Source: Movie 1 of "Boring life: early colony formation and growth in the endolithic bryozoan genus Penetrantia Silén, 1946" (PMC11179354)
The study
The authors keep live boring bryozoans, which dissolve their way into mollusc shells, in the laboratory. They follow settlement, early colony formation and stolon growth in tropical Penetrantia clionoides from Guam and a temperate Penetrantia species from France.

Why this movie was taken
It documents a live ancestrula, the founder zooid of a colony, of P. clionoides in a shell of the gastropod Drupa morum. Zooids sit inside the shell and reach the water only through a borehole aperture, which an operculum can close; the lophophore is the tentacle crown used for filter feeding. Single stereomicroscope view of the shell surface, with no staining or fluorescent marker; colours are natural. The small round borehole aperture is near the centre, with a paler apertural rim around it. No clock or scale bar is visible in the frames supplied; frame interval and playback speed are not stated. The last frame is much darker overall, probably an editing fade-out. Untreated animal; water in the Guam setup was 28-30 °C.

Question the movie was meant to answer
What, if anything, happens at the ancestrula's aperture during the recording?

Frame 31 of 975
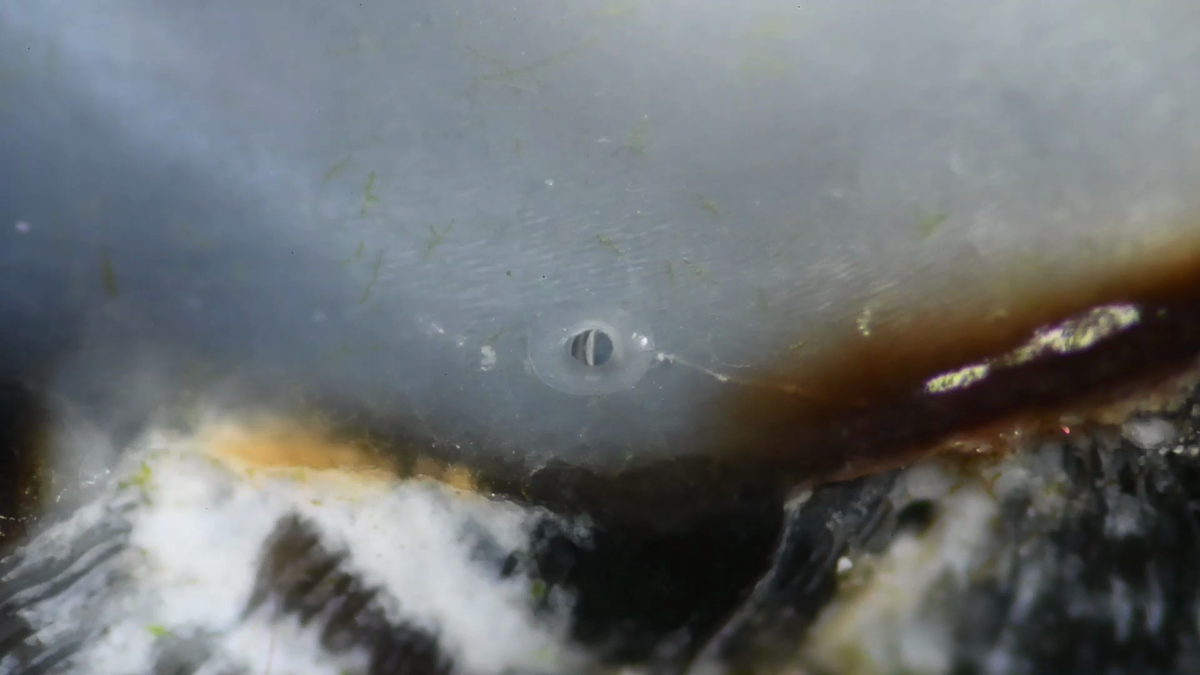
The ancestrula, the zooid formed by metamorphosis of the settled larva, lies hidden inside the Drupa shell, and only its doorway reaches the surface. Its soft body occupies a cavity dissolved in the carbonate, and the borehole aperture is its route to food, with a pale rim around it. In bryozoans generally, body-wall muscles raise the coelomic fluid pressure, which everts the tentacle sheath and pushes out the lophophore; cilia on the tentacles then drive the feeding current. A large retractor muscle can pull the crown back within a fraction of a second, and in Penetrantia opercular muscles then shut the lid. The recording tests whether this untreated founder works its doorway, and perhaps feeds.

The polypide is now withdrawn, since no tentacles project above the shell. A pale, slightly curved bar crosses the dark aperture. It is probably the operculum's edge, seen with the lid tilted ajar, which would suggest a pause before emergence or after retraction. A ridge on a closed lid could look similar, and only movement will decide. The fine pale thread leading away from the rim might mark a stolon beneath the surface, but it could equally be a shell scratch or surface material.

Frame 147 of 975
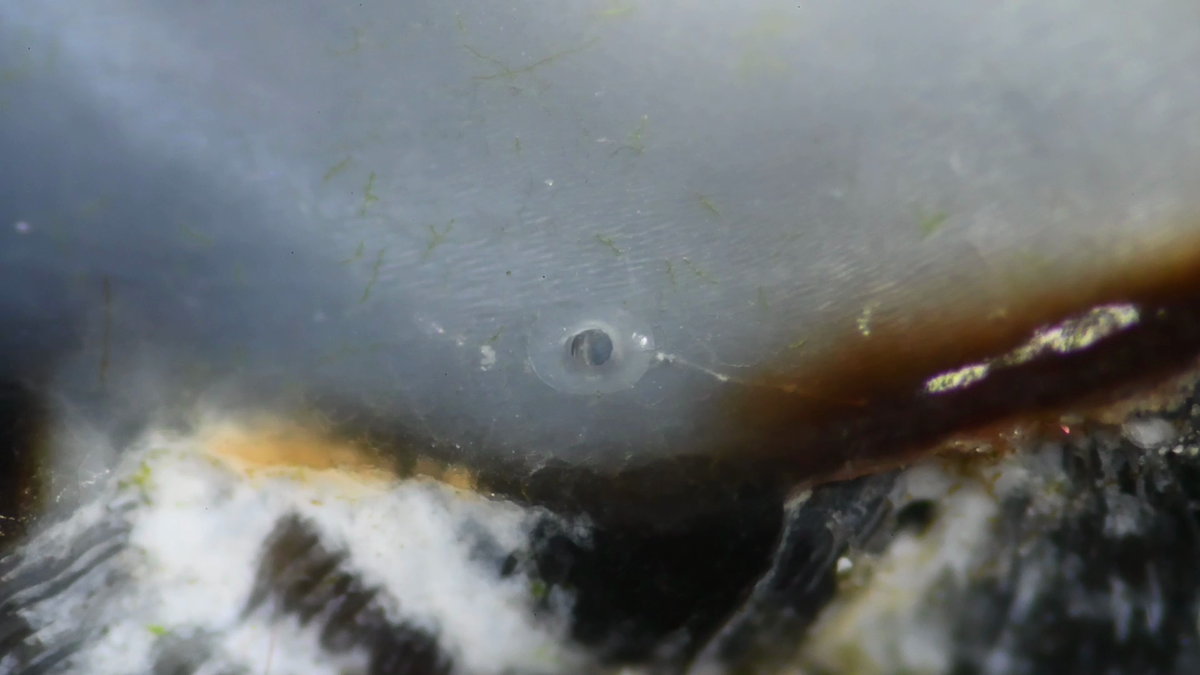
The ancestrula has probably just opened its doorway a little wider. The pale bar held its place across the aperture until near frame 131, then within about ten frames it dulled and moved roughly an eighth of the aperture width toward the finely lined side. Over the same frames the faint shadow on the shell beside that side deepened. The rim and shell stayed still, so the change belongs to the zooid. A bar that retreats while its shadow deepens is probably the free edge of an operculum lifting further, with the lid on the lined side and the smooth grey surface lying in the opening beside it.

Opercular closing muscles relaxing, or opening muscles pulling, could lift the lid like this, although neither is visible, and soft tissue shifting beside the lid could add to the change. No tentacles have emerged, so feeding has not begun. The long hold followed by an abrupt change fits muscle action better than growth.

The slender filament shifting over the shell far from the aperture is probably algal or cyanobacterial, and is not part of the ancestrula.

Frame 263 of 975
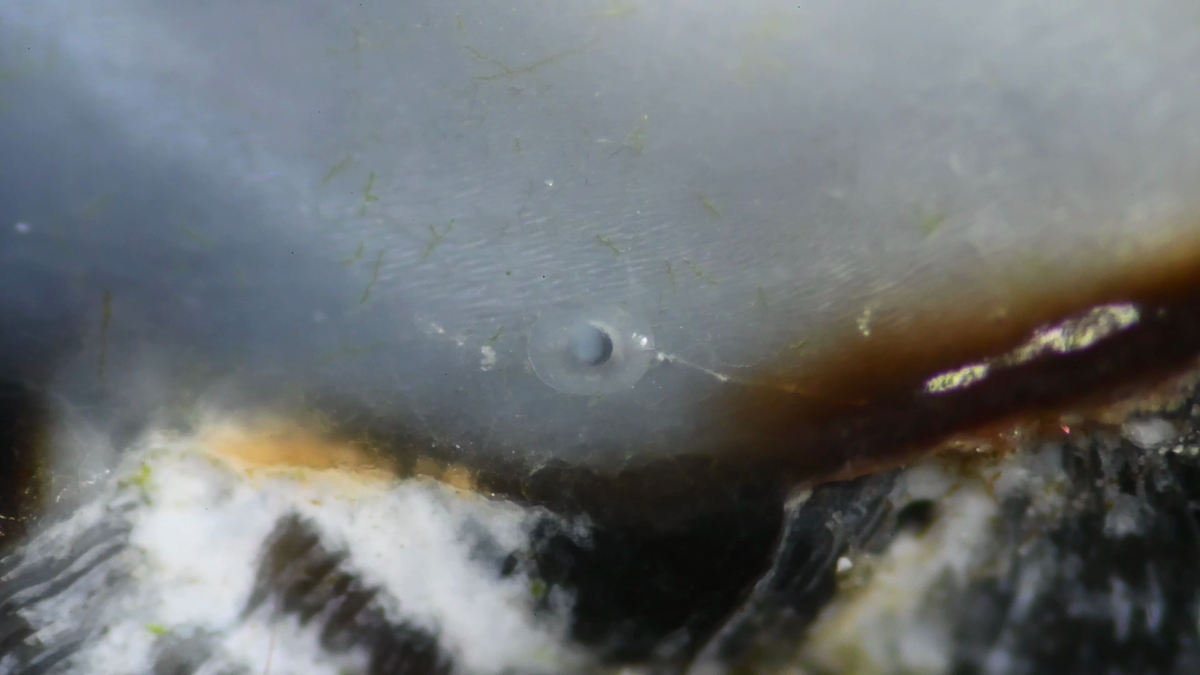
The ancestrula pushes its polypide out through the open doorway, with the tentacles still held together. Until about frame 213 the bar and grey surface barely change. A smooth, pale dome then swells up through the open side of the doorway, covers the bar and leans past the rim. The dome is the end of a column pointing toward the viewer, and its shadow shows how far it stands out: a narrow shade on the shell grows steadily from the rim to nearly three aperture widths by about frame 257, and a fainter one appears on the other side. The raised lid alone cast a much shorter shadow that did not grow.

This is therefore the start of lophophore protrusion, probably the tentacle bundle inside or just leaving its everting sheath. In gymnolaemate bryozoans, parietal muscles squeeze the body wall and the rise in coelomic pressure drives the polypide out [PMC7317743], which would suit so gradual a rise, though no muscle is visible here. The column stays narrow for nearly the whole interval, so the tentacles have not opened into a crown and the ancestrula is not yet feeding.

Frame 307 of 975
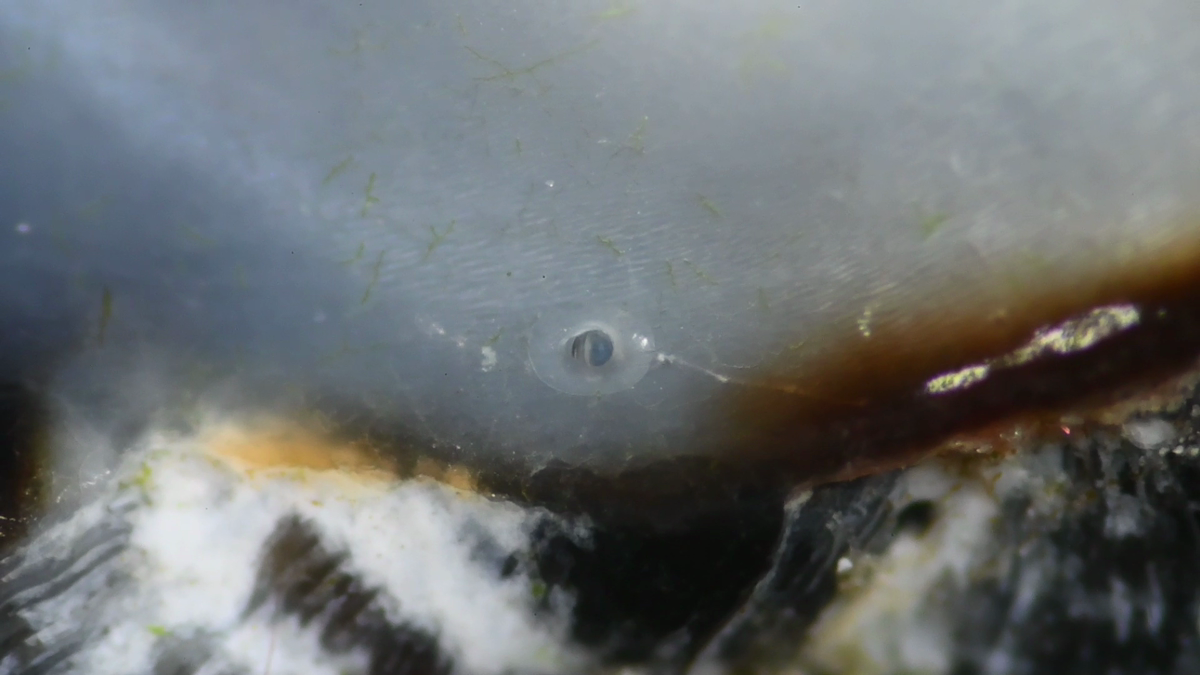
The ancestrula begins to spread its tentacles and almost at once pulls the whole lophophore back. Early in the interval, up to frame 271, the column's narrow shadow broadens into a fan more than half as wide again, small bright glints appear beyond the rim, and the opening looks striped because out-of-focus tentacles lie across it. By frames 273-275 the fan, the glints and the long shadow have gone. The pale bar is back across the doorway by about frame 281, and the lid's own short shadow remains, so the operculum stays ajar over a withdrawn polypide.

The polypide took about 50 frames to rise and no more than about six to vanish. That asymmetry fits the two mechanisms known in bryozoans: slow hydrostatic protrusion, and retraction by paired retractor muscles, the largest in the zooid [PMC7317743]. The opening of the crown was so short that the ancestrula had little or no time to feed, and no food or flow can be seen. The excursion may have been a brief test of the water or a startled withdrawal; nothing in view shows a trigger.

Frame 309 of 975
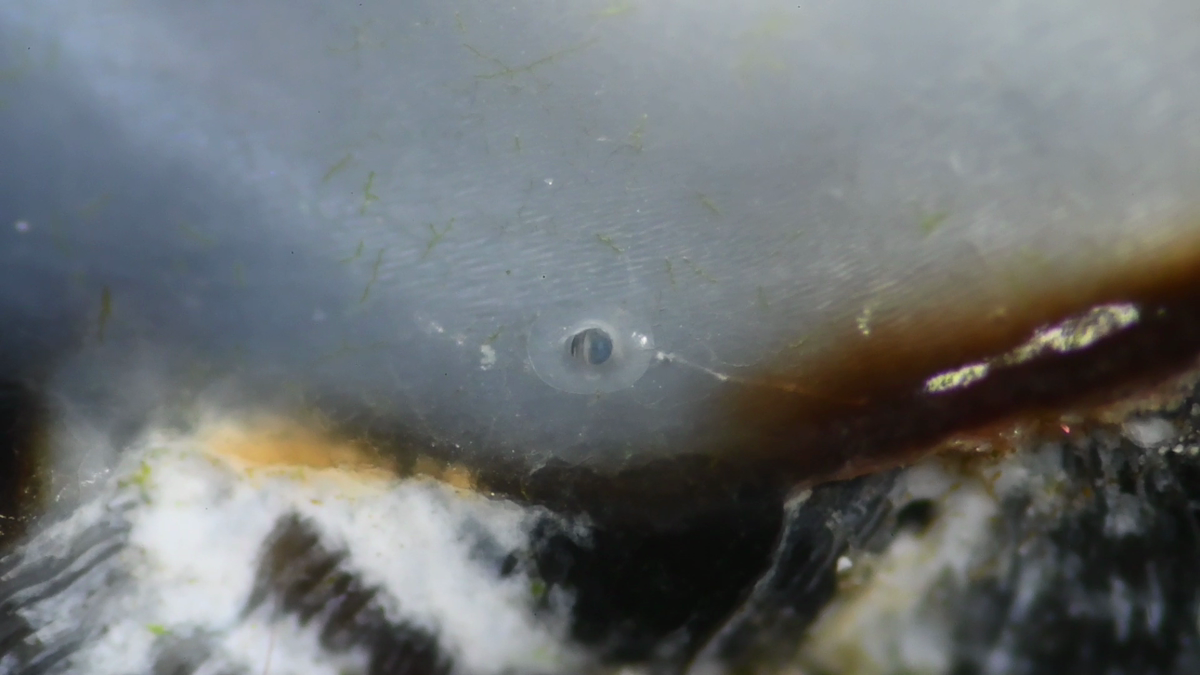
The ancestrula holds its doorway still over these two frames. The pale bar still stands across the aperture between the finely lined side and the grey-blue surface, and no tentacles are out. The aperture, rim and surrounding shell shift together very slightly, so this is movement of the view rather than of the zooid.

The lid's short shadow is still on the shell, and it is deeper than at the start of the recording, so the operculum is probably still ajar after the lophophore's withdrawal. The hold is too brief to show whether opercular muscles are actively fixing the lid or whether it is resting. The polypide remains withdrawn, so the ancestrula is not feeding.

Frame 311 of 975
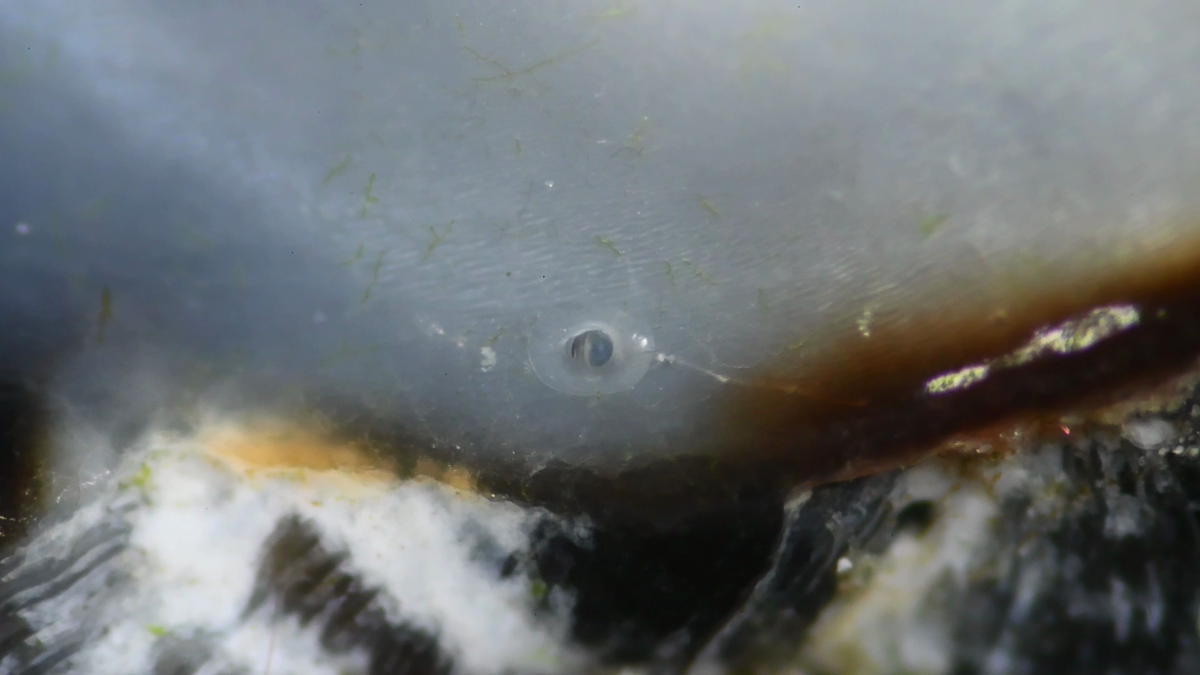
The ancestrula keeps its doorway in the same posture, with no sign of a new attempt to emerge. The pale bar still crosses the aperture between the finely lined side and the grey-blue surface. The bar looks marginally duller, but the whole shell shifts slightly at the same time, so this is too small to count as lid movement.

With only two frames elapsed, the hold mainly rules out a muscle-driven snap as abrupt as the one that withdrew the lophophore. It cannot separate a lid held ajar by steady opercular muscle tone from one at passive rest. No tentacles cross the rim, so the polypide remains withdrawn and is not feeding.

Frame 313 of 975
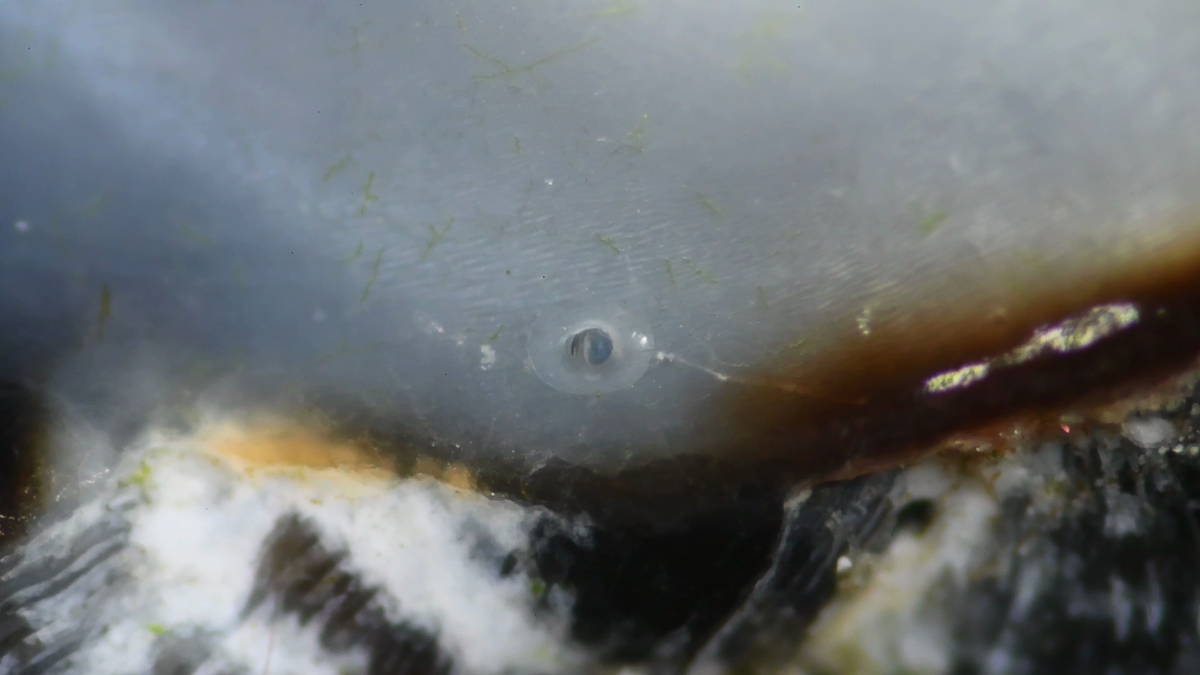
The ancestrula is still holding its doorway in the same posture and makes no visible move to emerge or to shut. The pale bar still separates the finely lined side from the grey-blue surface, and no tentacles cross the rim, so the polypide stays withdrawn and is not feeding. The bar and the fine lines look a little softer than before, but the shell around them also shifts and softens slightly, so this is not evidence that the lid is tilting.

The posture has now held through several brief checks, so the zooid has not followed its withdrawal with an immediate second protrusion. Coelomic pressure and opercular muscle tone are probably steady for the moment, though neither can be seen. The lid's shadow persists, which favours a lid still standing ajar.

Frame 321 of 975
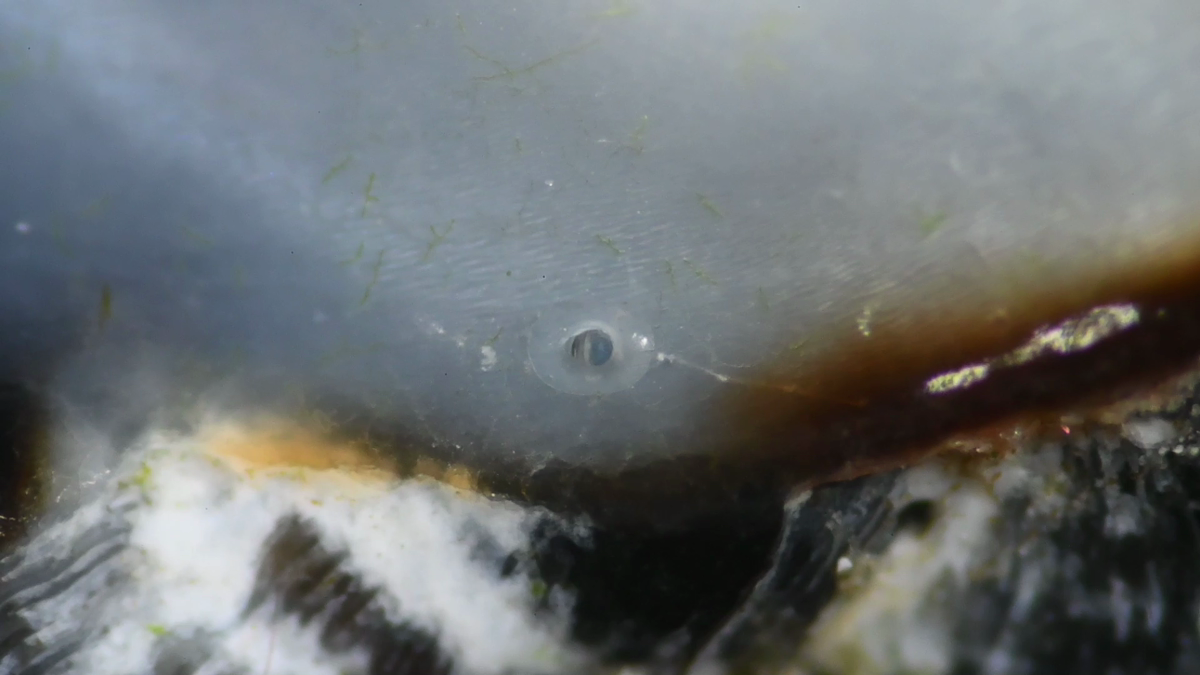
The ancestrula is still holding its doorway in the posture it took up after the lophophore withdrew, and its polypide remains inside. The pale bar keeps its place between the finely lined side and the grey-blue surface throughout these eight frames, and no tentacles cross the rim. The slight softening of the bar and lines seen earlier has not developed into a tilt, which supports reading it as a change in the view rather than slow lid movement.

The long shadow that marked the lophophore's rise has not returned, so coelomic pressure is probably not being raised to push the polypide out again. The zooid may be pausing after a disturbance or simply resting between excursions, and this stillness cannot tell the two apart. The lid appears to be left ajar, since its short shadow stays on the shell.

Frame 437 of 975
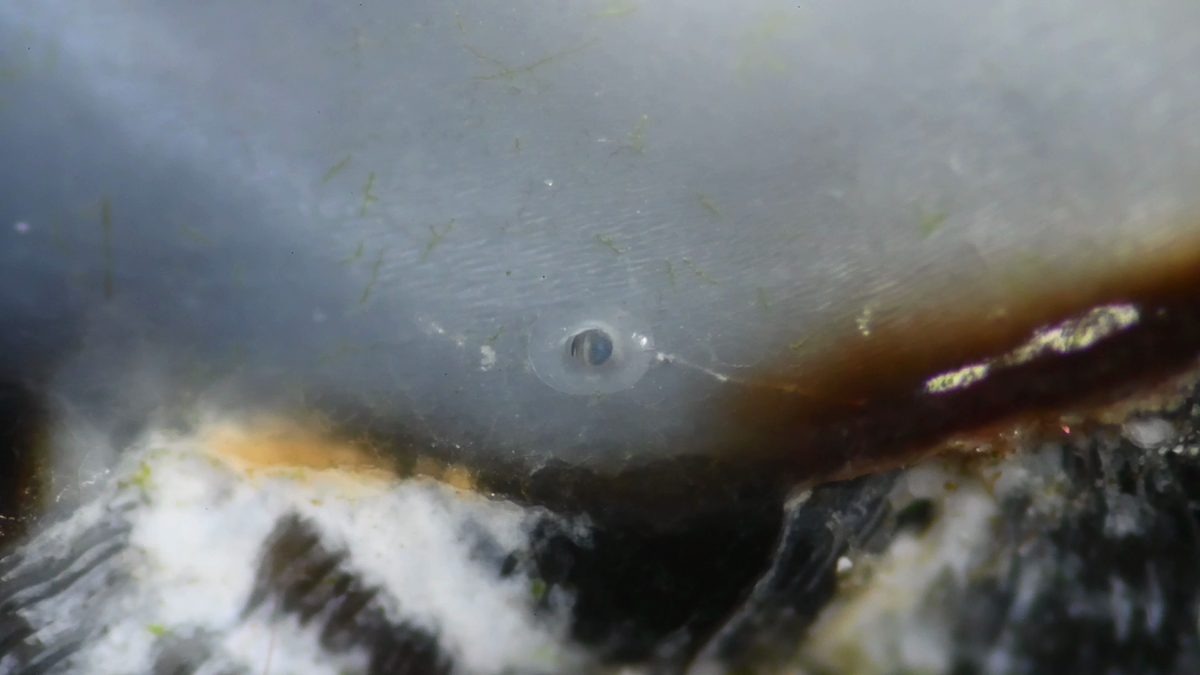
The ancestrula leaves its doorway in the same posture for the whole interval, and its polypide stays withdrawn. The pale bar still stands between the finely lined side and the grey-blue surface, the lid's short shadow is unchanged, and no tentacles cross the rim, so the zooid is not feeding. This hold lasts more than twice as long as the lophophore took to rise earlier, and no second protrusion has followed the withdrawal. A lid left ajar this steadily is probably a posture the zooid can keep cheaply, by resting tension or steady opercular muscle tone, rather than a brief stage of opening or closing.

The clear movement is far from the aperture, where the probable algal or cyanobacterial filament gradually appears longer and thinner. It now extends to the opposite side from where it lay earlier, so it is probably pivoting rather than growing. With no tentacles out, the ancestrula's feeding current cannot be driving it.

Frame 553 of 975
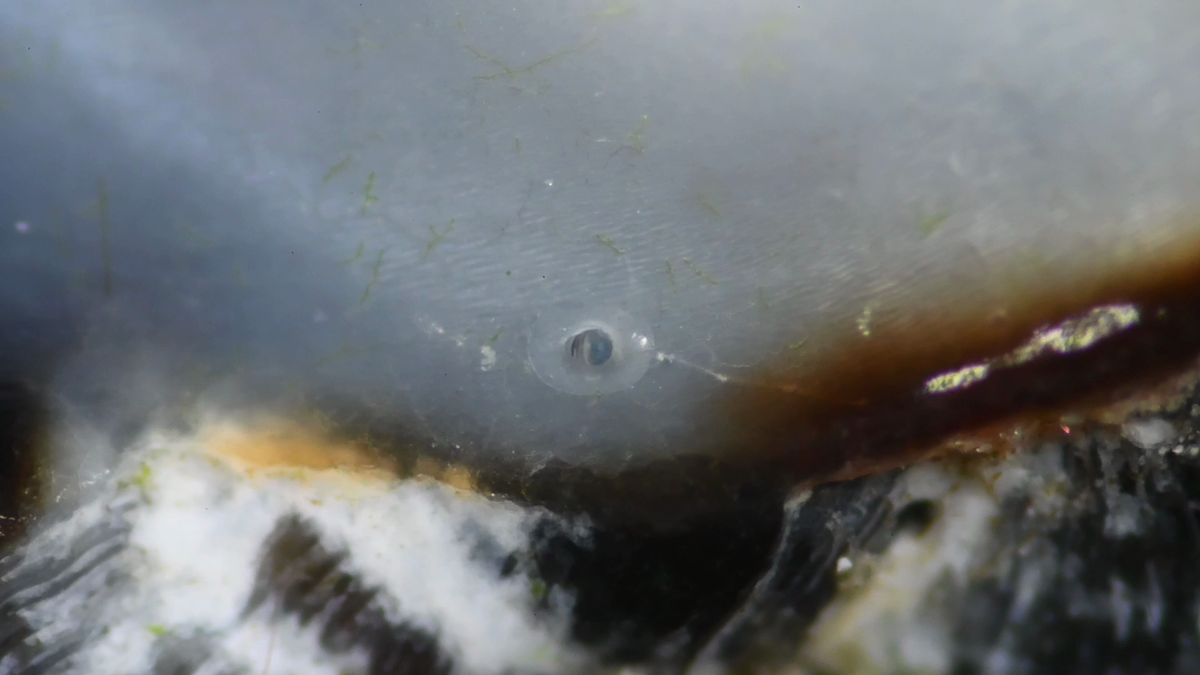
The ancestrula still holds its doorway unchanged, and its polypide stays withdrawn, so it is not feeding. The pale bar keeps its place between the finely lined side and the grey-blue surface, and no tentacles cross the rim. The zooid has now held this posture for well over twice as long as the posture it showed at the start, so its doorway movements are not following a short, regular rhythm.

The lid stands about as far ajar as it did just before the lophophore rose, judging from its shadow, and further than at the start of the recording. The zooid has therefore withdrawn without shutting itself in, and could presumably emerge again without first lifting the lid. Coelomic pressure has probably stayed too low to push the polypide out. Stillness alone cannot show whether the zooid is resting, cautious after a disturbance or not ready to feed.

